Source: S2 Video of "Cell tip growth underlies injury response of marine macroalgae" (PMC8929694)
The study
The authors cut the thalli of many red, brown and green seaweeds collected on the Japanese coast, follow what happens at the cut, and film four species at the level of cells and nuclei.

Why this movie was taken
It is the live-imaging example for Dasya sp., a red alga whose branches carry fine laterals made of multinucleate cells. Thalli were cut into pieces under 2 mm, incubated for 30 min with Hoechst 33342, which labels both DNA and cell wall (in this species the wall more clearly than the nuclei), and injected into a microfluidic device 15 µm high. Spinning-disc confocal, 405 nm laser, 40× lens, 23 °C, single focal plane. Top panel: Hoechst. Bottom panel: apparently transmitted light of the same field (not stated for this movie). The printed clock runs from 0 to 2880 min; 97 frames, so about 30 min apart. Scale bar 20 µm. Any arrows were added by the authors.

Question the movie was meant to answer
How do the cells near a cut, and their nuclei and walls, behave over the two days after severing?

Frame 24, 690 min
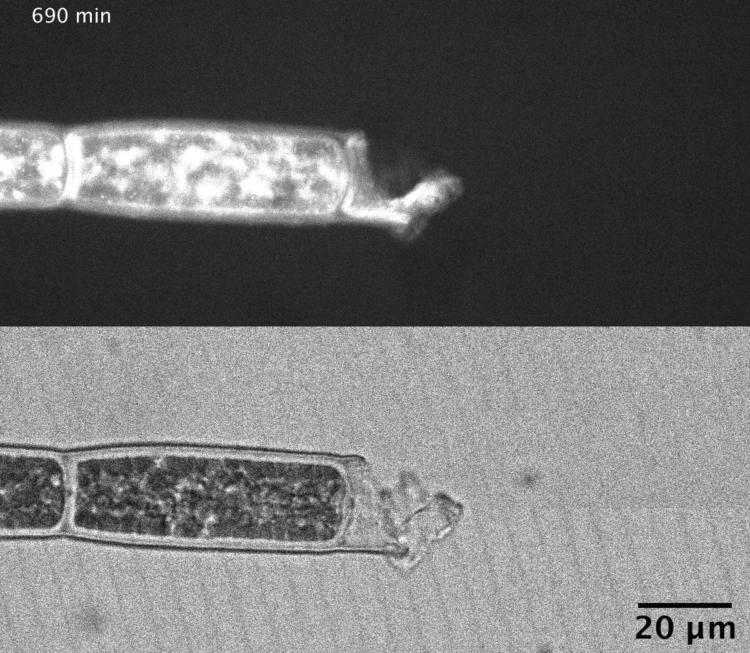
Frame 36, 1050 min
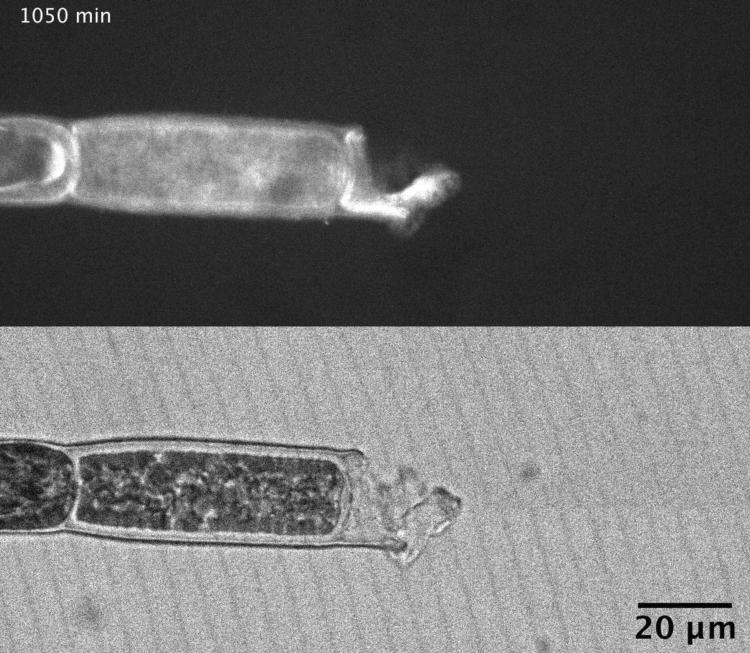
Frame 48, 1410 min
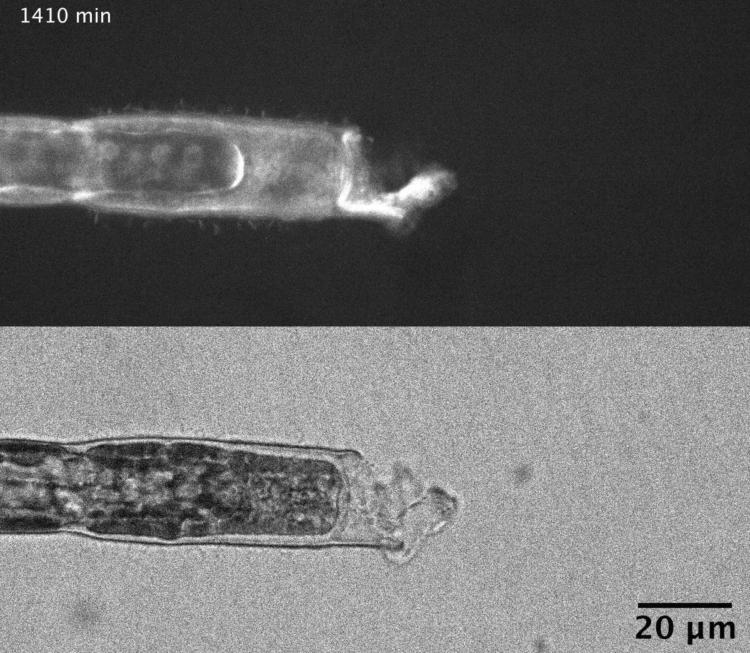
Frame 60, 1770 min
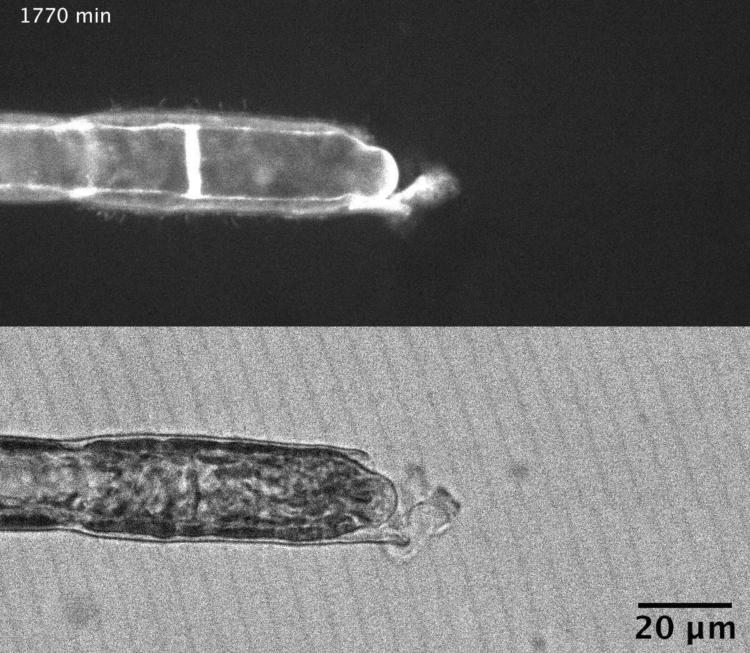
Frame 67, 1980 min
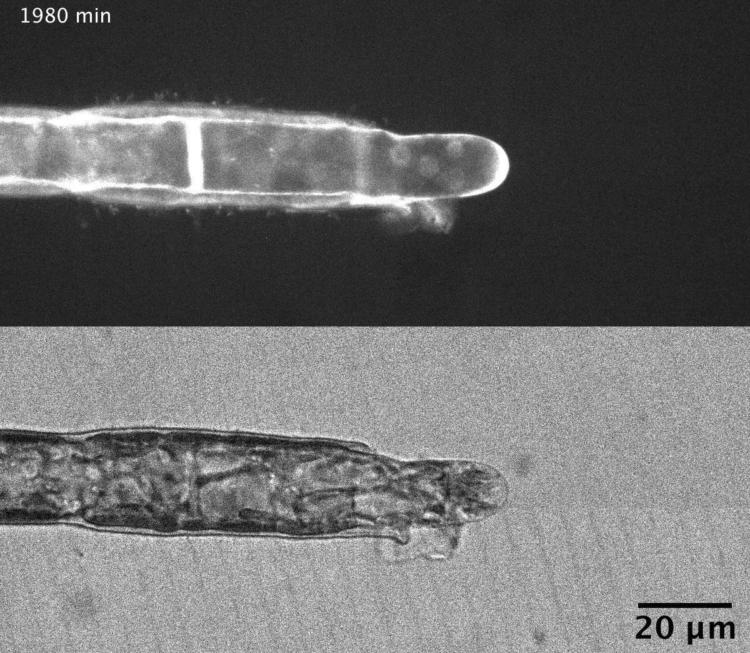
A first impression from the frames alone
The tip passes an old cross-wall as a narrow cone carrying a round Hoechst body, then widens again. Seen: the apical crescent merges with the cross-wall and bows it (1050-1140 min). At 1230 min the tip beyond the junction is conical and holds a round, ring-like Hoechst body at its apex; by 1380 min it is broad again. Bright remnants stay at both sides of the junction, and advance speeds up after passage. Inference: the cross-wall yields locally by tearing or enzymatic softening. The pit-plug region is a plausible weak point, but no pore is resolved. The round body could be a nucleus squeezed to the apex or trapped plug and debris; either would be unusual, since nuclei later stay about 11-14 µm behind the apex.

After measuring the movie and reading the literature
Regrowing seaweed cell crosses dead neighbours' walls
One regenerating red-alga cell, growing through two dead neighbours, passed both old end-walls in its way as a tapered tip; the bright round body at its tip is more likely thick tip wall than a squeezed nucleus, and pausing, thickening and tapering also occurred later with no wall in the way.

What cannot be settled comes first. There is one plane, one picture every 30 min, one dye for wall and DNA, and one Dasya cell. So how the wall gives way, and what the round body is, are untested.

What is seen: two cells nearest the wound die during imaging, by 30 and by about 120 min. A living cell behind them grows through both, passing 2 of 2 old walls. At the first, its speed falls from about 6 to 2 µm/h and then reaches about 8. The wall bows as a complete sheet, its central line in transmitted light is lost by 1200 min, and at 1230 min the tip is a cone that later broadens. The cone is about 14 µm wide at its base, with remnants at both margins. This argues against passage through a small pit-plug pore; it does not tell tearing from softening, nor fully exclude passage out of plane.

The round body is real but appears in 1 of 2 crossings. A saturated lens fills the tip in the two frames before, and a shrinking cap stays at the apex in the two after. The body is about 7 µm across; nuclei are about 4 µm and usually lie 10 µm or more behind. A dispersing apical cap of wall explains this best. A nucleus over the cap is not excluded: a bright nucleus-sized body lies just behind in the next frame.

Does the wall cause the pause, thick cap and taper? The evidence is mixed. In frames 33-97 the apical signal exceeds 3000 in 3 of 65 frames, all at release from a wall. But the tip also pauses in open medium at 2220-2310 min, at the second mitosis, and then its cap thickens from 2.8 to 4.3 µm and the tip narrows, without any wall. The pause at the end wall follows the first mitosis and overlaps septation. So only one of the two wall pauses is free of a reported mitosis, and restarting growth after any pause may be enough to thicken and narrow the tip. I therefore keep the crossings and withdraw a barrier-specific cycle as a firm claim.

The four other movies contain no such crossing. The paper does not describe it: Fig 3C starts after the first and skips the second; S3 Fig has no Dasya. Growth inside a dead red-algal cell is known in Griffithsia (PMC9266221), and plant tips constrict at obstacles (PMC5431147). What is left is passage of old cross-walls by one Dasya cell: a modest new case. Fast stacks with separate labels, in several cells, away from mitosis, would decide.

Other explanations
1. Nucleus driven to the apex, alone or over the cap (about 25-30%). For: round, ring-like, 1 frame; a bright 4.3 µm body lies 10.7 µm behind the apex next frame, about 3 µm back in lab coordinates. Against: body about 1.6 times nuclear width; cap stays at the apex.
2. Trapped plug or debris (about 10%). For: dead content is Hoechst-positive. Against: no plug resolved.
3. Growth through a small central pit-plug pore (about 10%). Against: 14 µm base, whole sheet bows.
4. Tip slides round the wall out of plane (about 15-20%). For: single plane, 15 µm device. Against: flanks arise from both margins; central line vanishes in transmitted light.
5. Wall already open (under 5%). Against: continuous to frame 36, then bowed.
6. General restart-of-growth shape change, unrelated to a wall (explains cap and taper, not the crossing; about 50%). For: frames 75-86. Against: weaker cap there (2797 against 3369-4095) and slower narrowing.
7. Pauses set by the nuclear cycle. For: open-medium pause at mitosis; end-wall pause follows mitosis. Against: no mitosis is reported at 1080-1140 min, but nuclei are too faint to exclude it; the tip was still at 7.4 µm/h at frame 54, the first mitosis.
8. Focus artefact for the taper (under 5%).

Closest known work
Nearest opened: PMC9266221 (passages): Griffithsia repair cells elongate inside a dead cell's lumen and fuse; tip H2O2 proposed to loosen wall. Left as new: passing an old cross-wall between two dead cells, in one Dasya cell.
PMC5431147 (opened, passages): pollen tubes, root hairs and moss protonemata constrict and pass 1 µm gaps, nuclei included; pollen-tube speed unchanged before and after. Differs: rigid artificial gap.
PMC8929694 (opened): same movie; crossing not described.
Not opened, abstracts only: PMC8092280 (hyphae in narrow channels), PMC5567307 (intrahyphal hyphae in a fungal mutant).
Older phycological literature on regeneration through dead cells was not reachable, so absence in print is not shown.

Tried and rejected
Wrong-row kymograph and zooms discarded. Tip tracking invalid at frames 30-32. Cross-wall tracking invalid after frame 36. Automatic crescent width erratic, not used. Blob detection splits the crescent, so only bodies away from the apex are quoted. In a check, frames 62-64 lock on wound debris (speed 14.3 then 3.5, 1.7; inner haze 122, 87) and are excluded from reading; excluding them leaves the 3 frames above 3000 unchanged. The falling signal in frames 88-94 reflects a rising lumen reference and is not read as wall thinning. My first version called the end wall an independent replicate of a barrier response; mitosis timing and the open-medium pause forced me to narrow that. S4 Cladophora is not a breach: its subapical cell pushes an intact septum.

